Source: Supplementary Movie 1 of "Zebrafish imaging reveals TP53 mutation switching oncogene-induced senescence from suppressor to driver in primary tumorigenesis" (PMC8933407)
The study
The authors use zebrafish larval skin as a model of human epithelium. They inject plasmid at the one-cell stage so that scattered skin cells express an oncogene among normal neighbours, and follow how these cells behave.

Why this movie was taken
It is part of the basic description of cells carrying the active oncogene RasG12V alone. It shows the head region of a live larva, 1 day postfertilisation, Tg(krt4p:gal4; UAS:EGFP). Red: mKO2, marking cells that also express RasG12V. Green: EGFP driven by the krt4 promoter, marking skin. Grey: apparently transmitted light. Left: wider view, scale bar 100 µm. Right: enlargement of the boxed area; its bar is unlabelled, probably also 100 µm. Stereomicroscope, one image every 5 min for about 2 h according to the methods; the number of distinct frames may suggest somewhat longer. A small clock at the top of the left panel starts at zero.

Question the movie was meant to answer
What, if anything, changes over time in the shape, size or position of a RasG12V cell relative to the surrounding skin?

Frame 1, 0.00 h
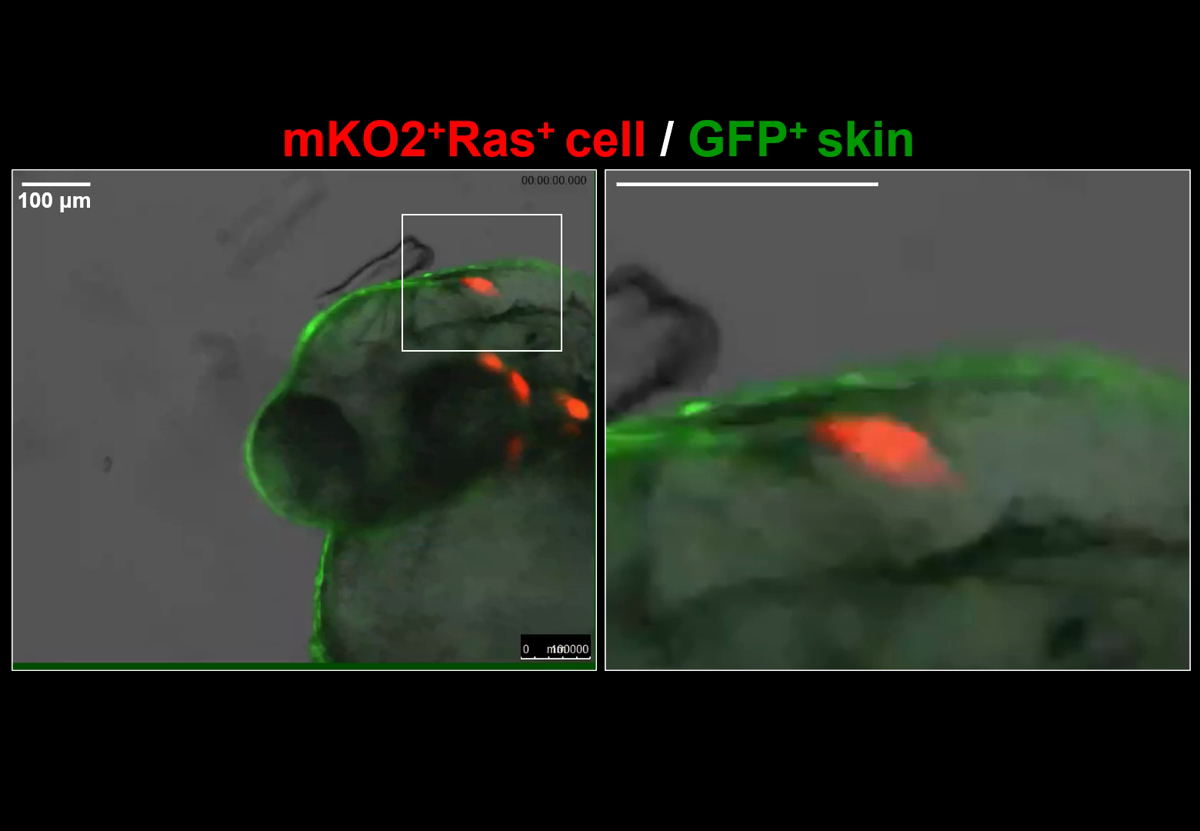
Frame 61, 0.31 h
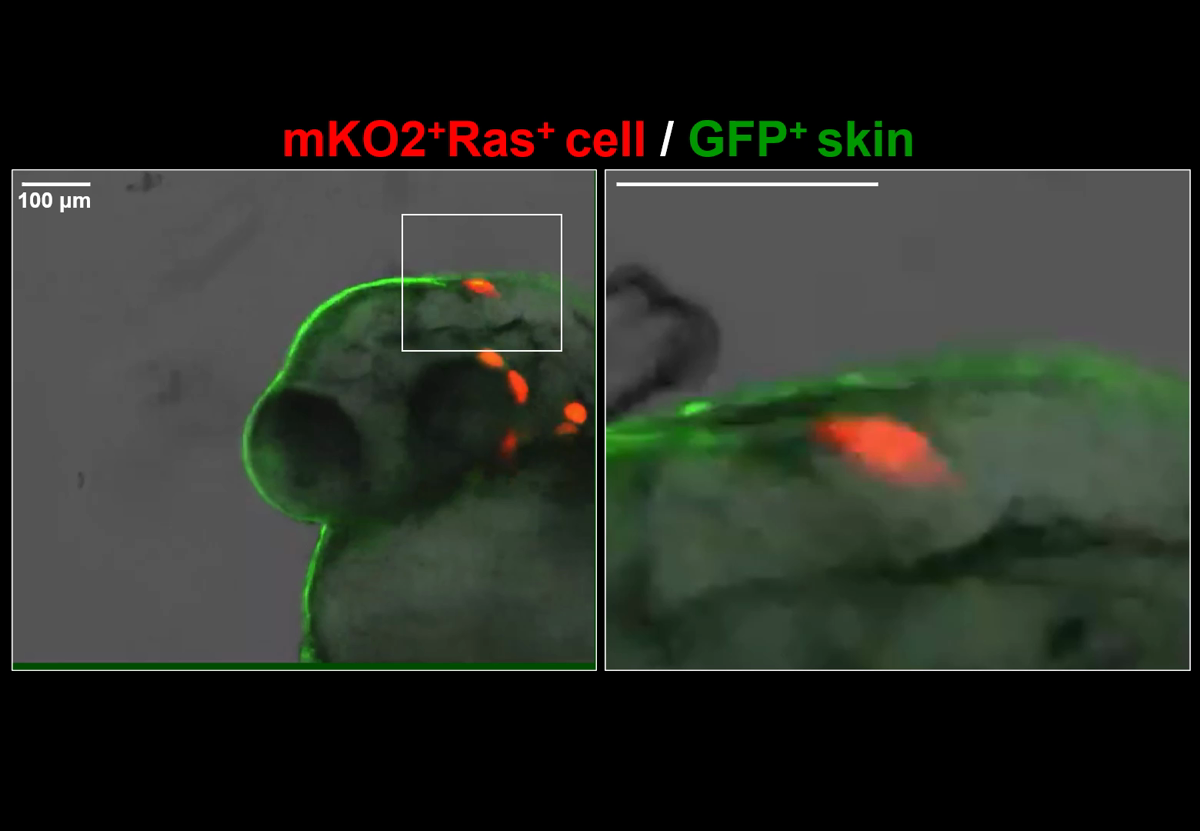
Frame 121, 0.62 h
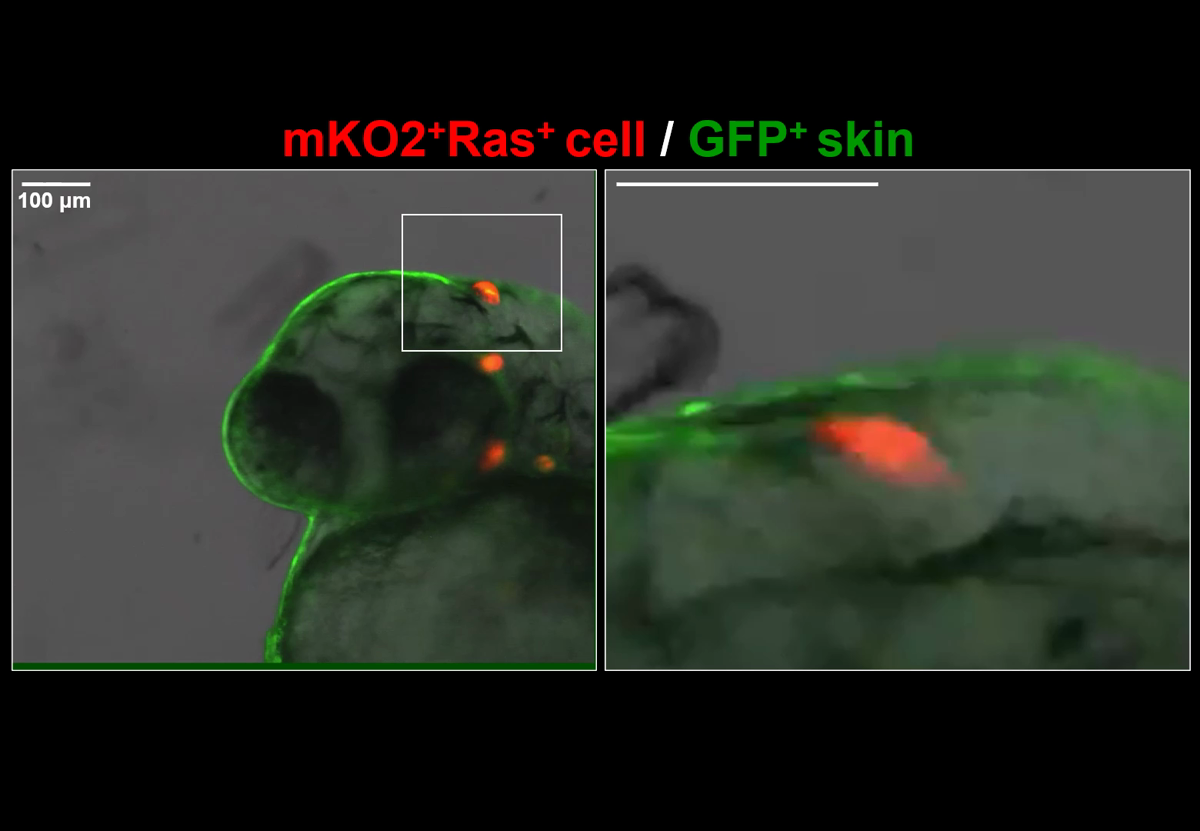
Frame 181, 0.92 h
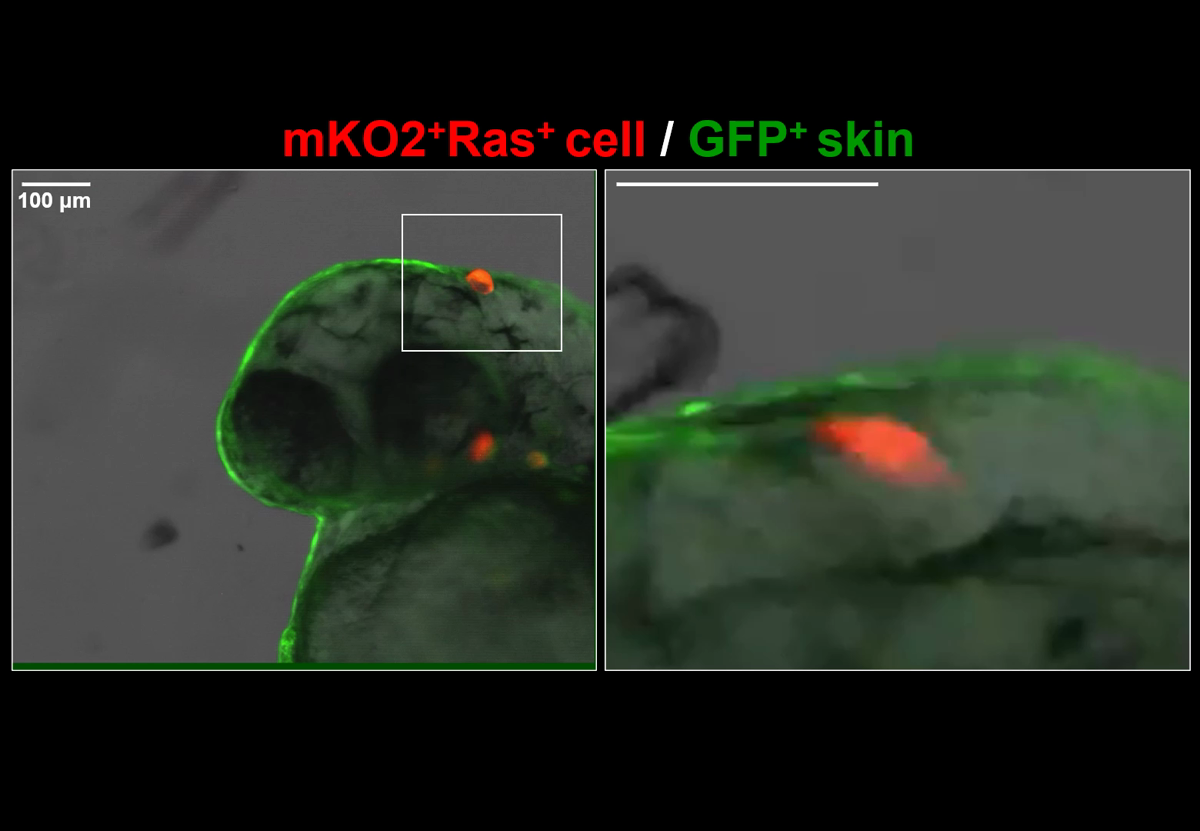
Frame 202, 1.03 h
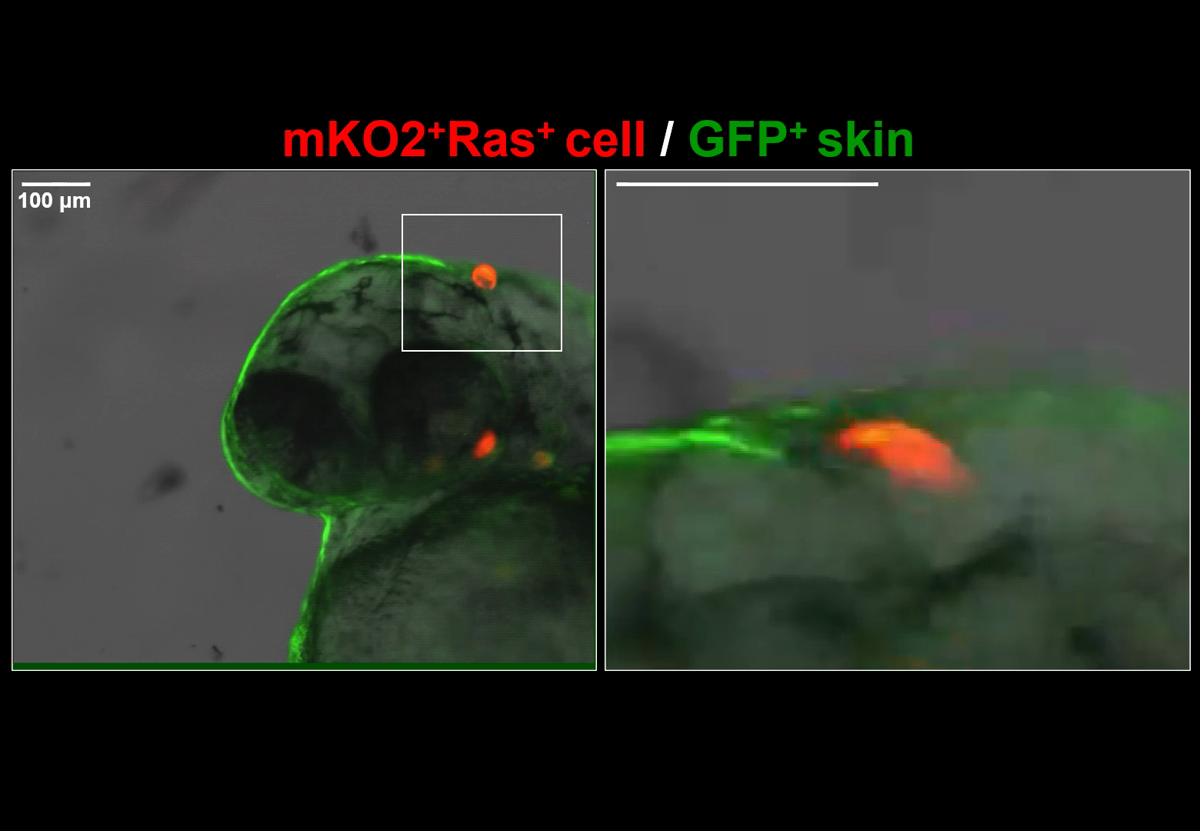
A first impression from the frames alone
Several separated RasG12V cells vanish within a short window, and the last two are compact beforehand. Seen: the cell behind the eye fades by about 0.40 h and the trunk-side cell is gone by 0.51 h. The cell above the eye changes from elongated (0.51 h) to compact (0.57-0.62 h) and is nearly gone by 0.63 h. With the dorsal cell's rounding, four mKO2-positive cells change in one short sequence. Inference: rounding may be a common step before loss, with timing set by a shared oncogene-expression clock, a tissue-wide signal or light stress. The first loss coincides with a large head shift and is weakest.

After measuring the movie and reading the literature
Three cancer-gene skin cells abruptly lose their glow
In one living fish embryo, three of six skin cells carrying a cancer gene each lost about 80-90% of their red glow between one picture and the next, at three different times; only one became rounder first, while the head was tilting, and how the glow was lost was not tested.

What would settle how these cells end, a death dye, a membrane marker, depth and an mKO2-only control, is missing, and one of the three losses coincides with the largest head tilt. What follows concerns six resolved cells in one larva.

Three of the six RasG12V cells drop by 92%, 87% and 82% in a single interval, and a small dim remnant stays at each site for one or two images. The movie is one series of 13 images shown twice, wide view first and enlargement second. The dorsal cell's rounding therefore overlaps the losses instead of following them. At the stated 5 min interval the losses come at about 25, 30 and 40 min.

Are they real? Two of the three, trunk-side and above-eye, occur when the head barely turns (3.6 and 1.9 px). The behind-eye loss occurs during a 13.0 px tilt, so it is weaker, as the first reader suspected. Defocus fails for all three: it predicts remnants roughly nine times larger in area than those seen. Bleaching would affect neighbours, but the dorsal and ventral cells do not dim. The small cell beside the trunk-side cell does, by 30% at that step and further at the end; this is far less than the losses, and lost glare may explain part of it.

Rounding is not a consistent forerunner. Only the above-eye cell changes shape before loss, and it does so during the second-largest tilt. The trunk-side cell was compact throughout, and the behind-eye cell was elongated when last seen. The dorsal cell rounds and stays. Nor is a shared clock needed: three independent losses would fall this close together about one time in five.

The biology is familiar. The paper shows RasG12V cells swelling, losing membrane E-cadherin, protruding without active caspase-3 and disappearing, with about 38% left at 2 dpf. What it does not describe, in the parts read, is the suddenness in single cells. In Movie 2 a cell that leaves remains visible as a floating sphere; here none appears. I lean to rupture or leakage in place (about 45%, inference) over intact detachment (about 35%).

The loss rate looks higher than the paper's average, but the movie was chosen to show elimination and light stress was not controlled. Nearest published work shows vSrc cells rounding and fragmenting (PMC6224566) and KRas cells extruding and later dying (PMC8664939). This is a modest instance of known oncogenic-cell elimination, and a warning about the movie's two-pass layout.

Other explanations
1. Intact detachment and drift (about 35%). For: the paper's stated route; seen in Movie 2. Against: remnants stay at 3 of 3 sites and no floating red body appears.
2. Head tilt or occlusion (about 15% for the trunk-side and above-eye cells, about 30% for the behind-eye cell). For: 13.0 px tilt at the behind-eye loss; the ventral cell brightens as the head turns. Against: tilt is only 3.6 and 1.9 px at the other two losses, and tilts of 10.2, 8.3 and 7.1 px occur with no loss.
3. Defocus. Tested for 3 of 3: blurring each cell to its ghost's peak predicts half-maximum areas of 2,254, 1,725 and 758 px; the ghosts measure 225, 192 and 87 px. Rejected as sole cause.
4. Bleaching. Against: dorsal and ventral cells do not dim. For: the small cell does, but by 30% at that step, not 82-92%.
5. Shared clock or tissue signal. Three independent losses fall within 3 of 12 intervals 21% of the time: not shown.
6. Light or mounting stress. From about 38% retained over 12-24 h, 6 cells should give 0.24-0.48 losses per hour, or 0.97 in 2 h at the 12 h rate; P(3 or more) about 0.002, 0.013, 0.074. Selected movie, cell gain ignored, no dose control: untested.
7. Rounding as an obligatory step. Against: 1 of 3 losses shows a shape change, and that one during a 10.2 px tilt; the dorsal cell rounds and is not lost.

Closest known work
Nearest: PMC8933407 (source, opened): same cells, elimination and apical protrusion. Left as new: only the per-cell time course of loss, 3 cells in 1 larva.
PMC6224566 (opened, passages): mosaic vSrc cells in zebrafish enveloping layer round up and split into apical and basal fragments, caspase-negative; with dominant-negative Anillin more round up and return. Same: non-apoptotic exit, rounding not always followed by loss. Differs: oncogene, stage, fragmentation instead of sudden dimming.
PMC8664939 (opened, passages): krt4:KRasV12 cells extrude apically and basally; internalised cells fragment, are engulfed and mostly disappear by 5 dpf. Differs: slower, internal.
Abstract only: PMC8496789 (rounded zebrafish epidermal cells reintegrate); PMC8261248 and PMC5346761 (methuosis, the latter through RAS/Rac1).

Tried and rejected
Cross-correlation of left box and right panel was uninformative (best 0.29); replaced by shape sequence and side-by-side images. First ghost sums were contaminated by neighbours; replaced by masked apertures. An earlier statement that survivors hold steady was narrowed after the small cell was measured. Using whole-panel step size as a measure of head motion was replaced by the landmark tilt. Defocus and synchrony not supported; bleaching not sufficient. Searches on phototoxicity and clustered extrusion gave no direct match.

